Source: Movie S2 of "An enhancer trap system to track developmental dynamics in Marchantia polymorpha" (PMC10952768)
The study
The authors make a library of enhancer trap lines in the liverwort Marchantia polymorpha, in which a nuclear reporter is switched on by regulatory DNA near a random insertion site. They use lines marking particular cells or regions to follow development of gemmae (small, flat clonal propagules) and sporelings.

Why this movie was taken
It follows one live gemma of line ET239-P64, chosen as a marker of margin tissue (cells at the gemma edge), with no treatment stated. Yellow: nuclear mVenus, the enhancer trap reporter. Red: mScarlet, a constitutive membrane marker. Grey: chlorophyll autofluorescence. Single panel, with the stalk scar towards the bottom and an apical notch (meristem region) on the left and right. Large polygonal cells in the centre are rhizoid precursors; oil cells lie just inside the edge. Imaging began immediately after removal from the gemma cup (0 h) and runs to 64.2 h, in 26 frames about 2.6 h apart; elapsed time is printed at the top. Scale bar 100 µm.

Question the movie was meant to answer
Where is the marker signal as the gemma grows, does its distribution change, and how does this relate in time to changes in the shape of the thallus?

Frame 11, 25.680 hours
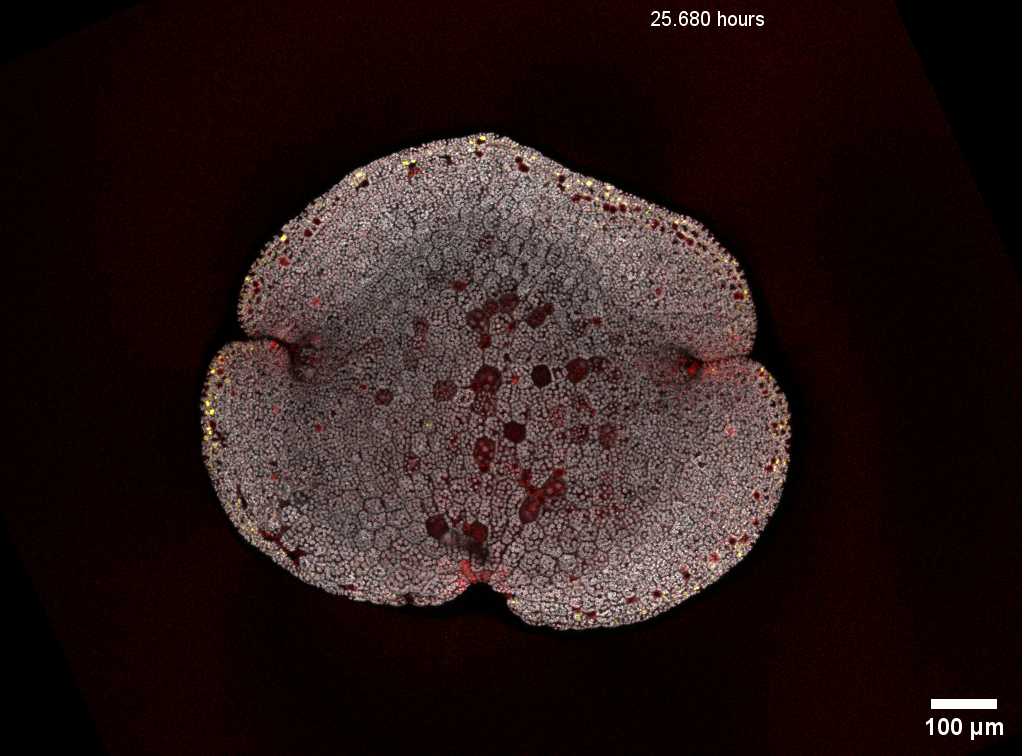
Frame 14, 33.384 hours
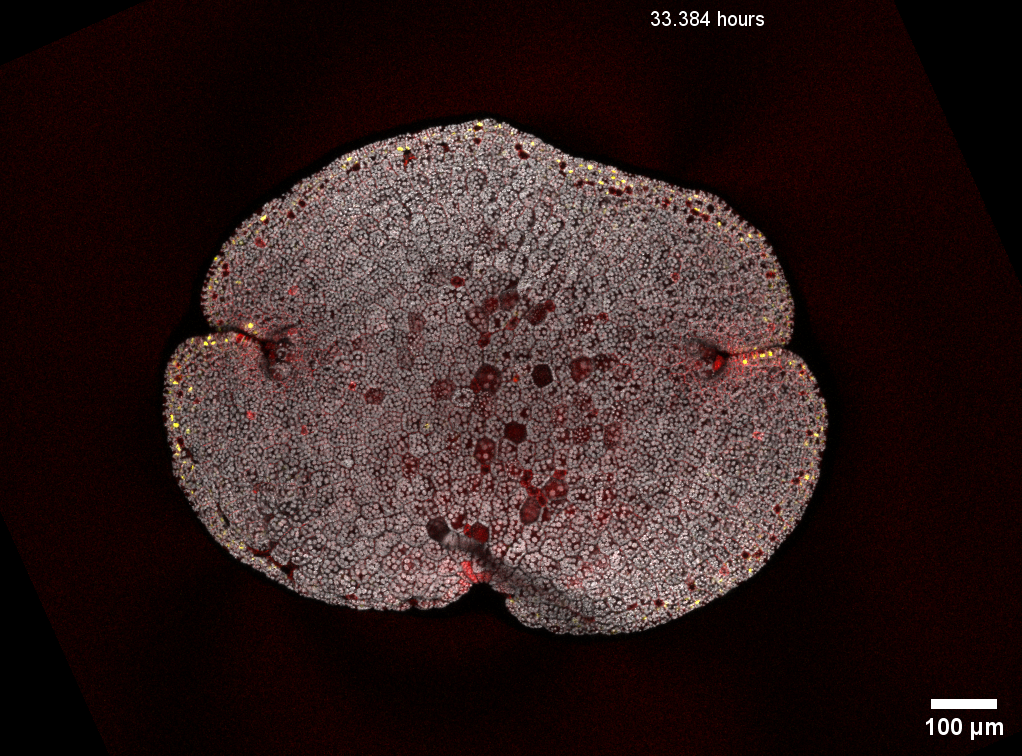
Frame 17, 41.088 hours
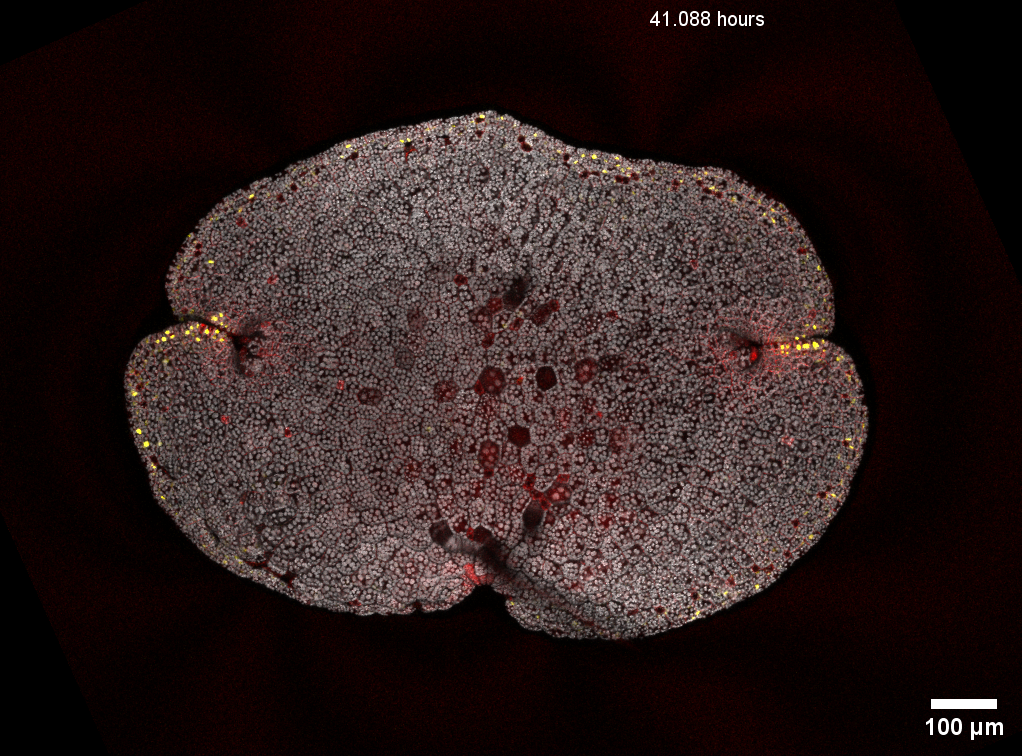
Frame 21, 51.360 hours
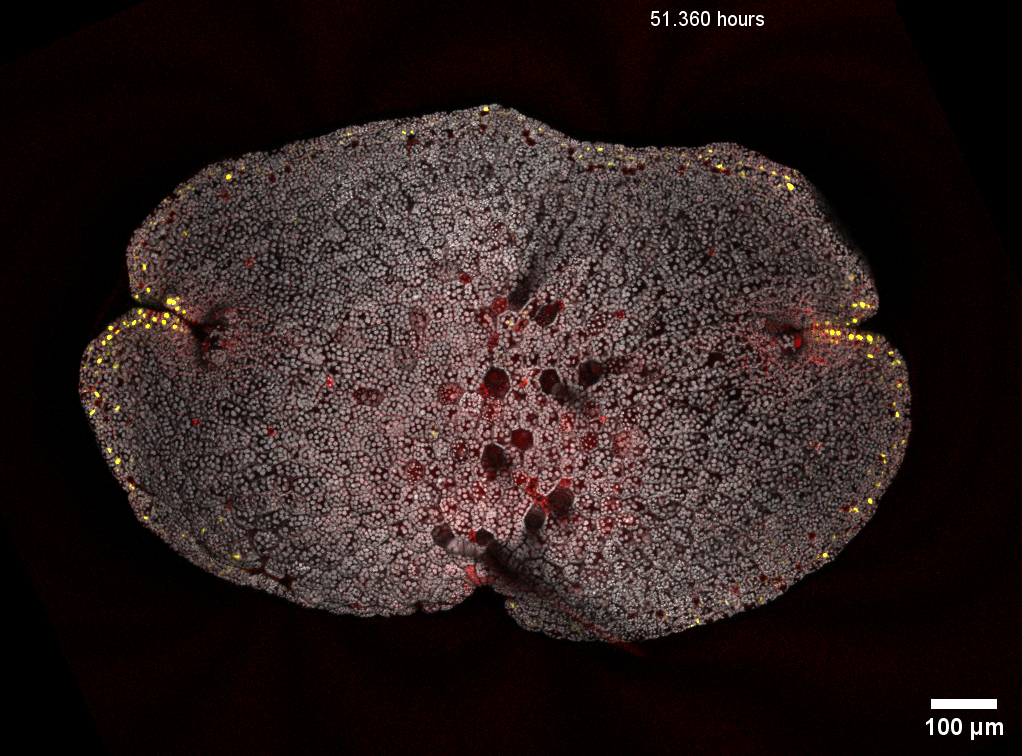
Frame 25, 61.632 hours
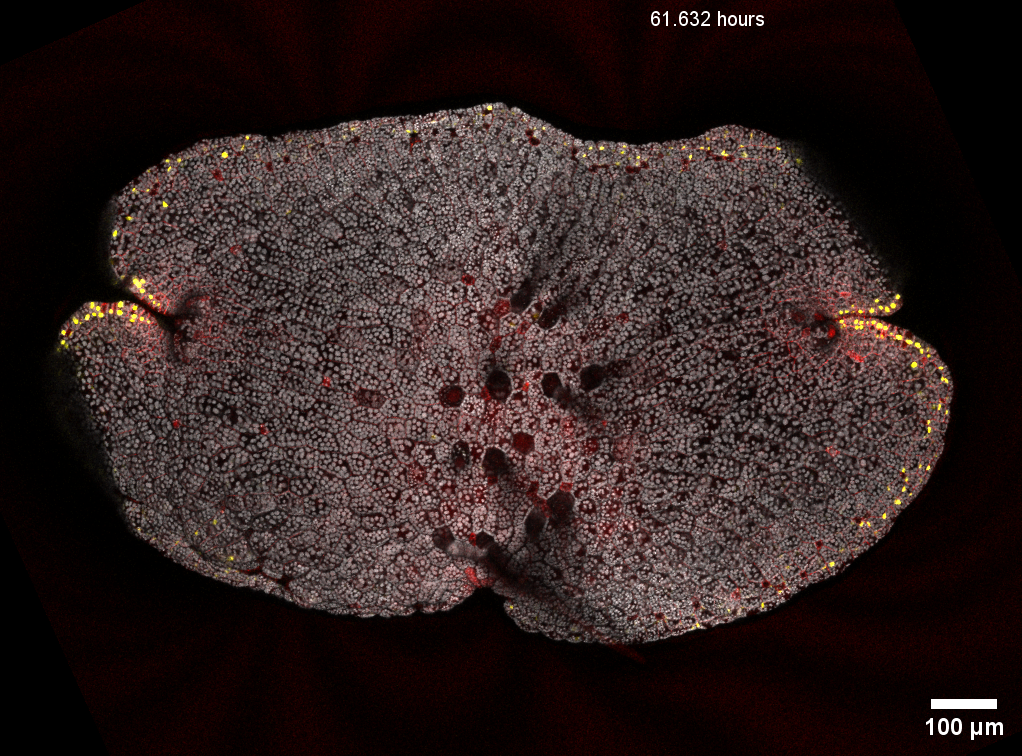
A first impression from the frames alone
Margin activation and late out-of-plane bending may share a diagonal, handed pattern. Seen: the first strong new mVenus nuclei line the basal-side wall of the right cleft (frames 12-14), while in the left cleft the first bright nucleus is on the apical-side wall (frame 13). The right apical-side wall fills only later (about frames 17-25). From frames 20-22 the flanks that leave focus are the right apical-side and left basal ones, the opposite diagonal, while the other two quadrants stay sharper. A simple tilt would blur one side, not two opposite corners. Inference: the gemma may twist like a propeller or saddle, with one lobe overlapping its neighbour at each notch in the same rotational sense, perhaps reflecting apical-cell division geometry or which wall lies in the focal plane. The left cleft fits less well, because its basal-side wall also gains a row and its apical-side lip has a defocused layer.

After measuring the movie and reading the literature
Uneven notches and lobes; shared twist unproven
In one growing liverwort gemma two opposite corners leave the imaged depth most, but whether new edge-marker signal follows a matching diagonal depends on how deep in the notch one counts, so a handed twist is untested.

The deciding tests, surface height from z-stacks, many gemmae and known mounting face, cannot be run here. The claim is that the wall which first gains marker nuclei, and the corners that later leave focus, follow linked diagonals that suggest a handed twist. This is one gemma with two notches.

The marker half depends on where one counts. In the right notch the basal wall leads, as stated. In the left notch the whole wall is also basal-first, by one frame and a few nuclei: one against none at frame 12, three against one at frame 13. But those early basal nuclei lie 46-65 px from the notch, near its mouth. In the innermost 40 px the apical wall leads, at frame 13 against frame 15. So the diagonal is absent over the whole wall and present in the deepest part, in two of two notches each way. I chose the inner window after seeing the data, and the left apical cluster may belong to a different layer.

The focus half is largely right. Haze is near zero until frame 19. It appears on the right apical flank from frame 20-21, the left basal flank from frame 22-23, and more weakly on the left apical flank. The right basal flank stays sharp (images). Edge width supports the right apical flank clearly but the left basal flank only locally. Because the published images are maximum projections, I infer that this tissue left the stack. Its direction and cause are untested.

Movie S1 gives mixed support. Its left notch is apical-led. Its right notch shows weak apical nuclei first, then brighter basal ones. The right flanks stay sharp to 48 h; a rise in the haze score there coincides with a rhizoid shadow. The left corners leave the field after 36 h. The auxin movie starts with marker already widespread and cannot test order.

An ordinary account covers this. The authors describe a second margin row and then a split through the thickness, with different times for the two notches of this gemma. Their control gemmalings fold and split unevenly. Lobes of older gemmalings are known to wave up and down, and tissue on both sides of the young apical cell is reported as identical.

What is left as new is a small description of which wall leads and which flanks haze. I give a real diagonal order about 8%, and rank the finding low.

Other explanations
- Handed twist linking marker and bending. For: innermost diagonal in 2 of 2 notches of S2; S1 left apical-led, right later basal-led; strongest haze on the opposite diagonal. Against: whole-wall order basal-first in 2 of 2 notches; 3 of 4 corners haze; S1 right flanks stay sharp to 48 h. About 8%.
- Diagonal bending unrelated to marker (saddle or uneven curling). For: haze order. Compatible with the best explanation; sign of height unknown.
- Basal wall generally leads. For: S2 left and right over the whole wall. Against: S2 left innermost, S1 left (8 against 4 nuclei at 24 h), and S1 right, where the first nuclei over threshold were apical (1/0 at 12 h, 2/1 at 15 h) before basal became brighter. About 8%.
- Layer or focus effect on marker order. For: the left apical cluster is set back above a dim lip, so it may be the second row rather than the same row as the basal nuclei. Against: rim contrast was even (0.36-0.38) at f14. Plausible contributor, not tested.

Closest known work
- PMC10952768 (opened; nearest): same line and movie, second row then z split, variable timing between notches and plants. Left as new: only a description of which wall leads and which flanks haze, in one gemma.
- PMC11634034 (opened, passages): tissue left and right of the young gemma apical cell is identical; the mature meristem is bilaterally symmetrical. It speaks against, but does not test, a handed apical cell.
- PMC7251115 (opened, passages): gemmaling lobes wave up and down. Same: lobes leave the plane. Differs: older gemmalings, no diagonal.
- PMC13320805 (opened, passages): young notches called left-right and dorsoventrally symmetrical.
- PMC5226888 (opened by keyword only, one reference-list hit): notch growth shapes the thallus.
Checks found no report of a handed gemma twist.

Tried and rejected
- My first conclusion that the left notch is simply basal-first: it holds for the whole wall but not the innermost 40 px, so it was narrowed.
- Rim chlorophyll contrast as a defocus measure: it rises as the blurred rim drops out of the mask.
- Edge width by sector: notches and stalk scar give false peaks; it does not clearly separate left-basal from left-apical.
- Haze in S1: noisy, up to 155 px at 0 h with sharp edges. Right-apical rises to 401 against 73 right-basal at 45 h, then right-basal leads (507 against 381 at 48 h). By eye the edges are sharp and a rhizoid shadow crosses the right-apical edge, so I do not count it as bending.
- S1 traces are approximate where lobes overlap; its right basal nuclei lie near the rim.
- A count script returned nothing and was rerun.

